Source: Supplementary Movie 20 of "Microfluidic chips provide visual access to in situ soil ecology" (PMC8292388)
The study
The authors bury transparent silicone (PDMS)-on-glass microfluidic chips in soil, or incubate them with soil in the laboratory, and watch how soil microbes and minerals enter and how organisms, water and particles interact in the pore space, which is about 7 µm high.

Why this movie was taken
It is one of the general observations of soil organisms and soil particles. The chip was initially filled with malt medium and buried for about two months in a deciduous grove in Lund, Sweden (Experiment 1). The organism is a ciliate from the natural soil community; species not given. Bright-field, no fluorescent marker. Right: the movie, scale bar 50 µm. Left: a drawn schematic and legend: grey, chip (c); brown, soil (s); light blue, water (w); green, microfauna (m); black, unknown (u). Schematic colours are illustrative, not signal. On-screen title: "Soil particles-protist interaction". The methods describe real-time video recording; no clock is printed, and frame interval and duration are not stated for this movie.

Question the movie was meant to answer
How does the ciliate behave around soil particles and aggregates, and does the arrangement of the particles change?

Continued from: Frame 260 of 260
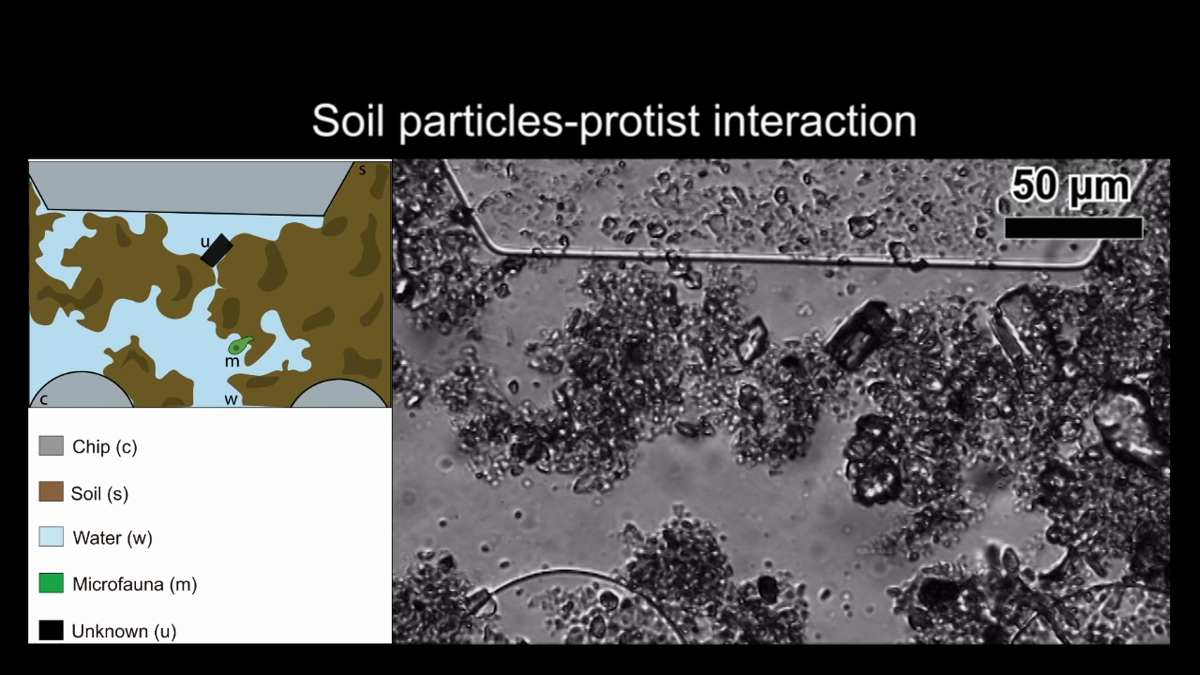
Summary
This soil pore system is a thin water layer holding aggregates of fine grains, through which a flexible, nearly transparent ciliate moves. Times are frame numbers, since no interval is given, and many frames repeat. A slender cell, very probably the ciliate, is present from frame 1: it wedges into the gap at the end of the chip wall (frames 1–42) and swims out again as the chip stops shifting (frames 52–54). By frame 87 it glides past the dark block and a pointed grain tilts; by frame 108 it disappears into the aggregate and disturbance spreads inward. From about frame 111 it crosses open water, stopping at frame 123 as a teardrop about 22 µm long. It then alternates fast runs with stops at crevices (frames 123–223), rounds up in the corner by the chip wall (frame 230), and works in a recess, moving grains, until it vanishes at frame 259. Cilia probably drive the runs, and contact or ciliary flow shifts loose grains. Foraging on bacteria would explain the pattern, but neither cilia nor feeding was resolved. I assume one individual, although the cell was lost from view several times.

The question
The movie answers partly. The ciliate swims quickly through open water, follows aggregate edges, and probes or squeezes into gaps (frames 1–54, 87–156, 190–258). The arrangement changes only locally, in two ways. Some changes last: the pointed grain turns and keeps its new orientation (frames 87–123 onward), small particles vanish from open water (by frame 173), and the small cluster and margin grains in the wall-side pocket are rearranged (frames 221–260). Others largely reverse: an oval grain inside the lobe changes while the cell is hidden and mostly recovers when it emerges (frames 101–123), and the fringe tongue springs back. The dark block, rounded cluster and main aggregates keep their arrangement from frame 1 to 260, allowing for chip movement. The authors' caption calls this pushing, and the cell does abut the pointed grain (frames 88–100). But a particle in open water also shifts about 8 µm without contact (frames 100–107), so water flow contributes, and there is no ciliate-free control.

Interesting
First, the fringe tongue of grains bends during contact and its base grain, displaced by about 4 µm, returns to within about 1 µm (frames 108–156). Sticky microbial polymers may tether it elastically. The return is fairly certain; the cause is a guess. Staining polymers, or treating with enzymes that digest them and looking for lost recoil, would test it.

Second, the cell changes from a teardrop 8–9 µm wide (frame 123) to an oval about 17 by 15 µm (frame 230). A rigid flat cell 15 µm wide could not stand on edge under a ceiling about 7 µm high, so real contraction or spreading is likelier than rolling alone. The change is fairly certain, the mechanism is not. High-speed imaging at several focal depths and chips with graded gap widths would help.

Third, the cell stops repeatedly at surfaces, each time in a new place: the gap at the wall's end, the bay by the dark block, the fringe tongue, the gap below the block and the pocket recess. This could be attraction to food or simply confinement steering it there. The stops are clear; the motive is not. Tracking many cells, with fluorescent bacteria on some surfaces, would separate these.

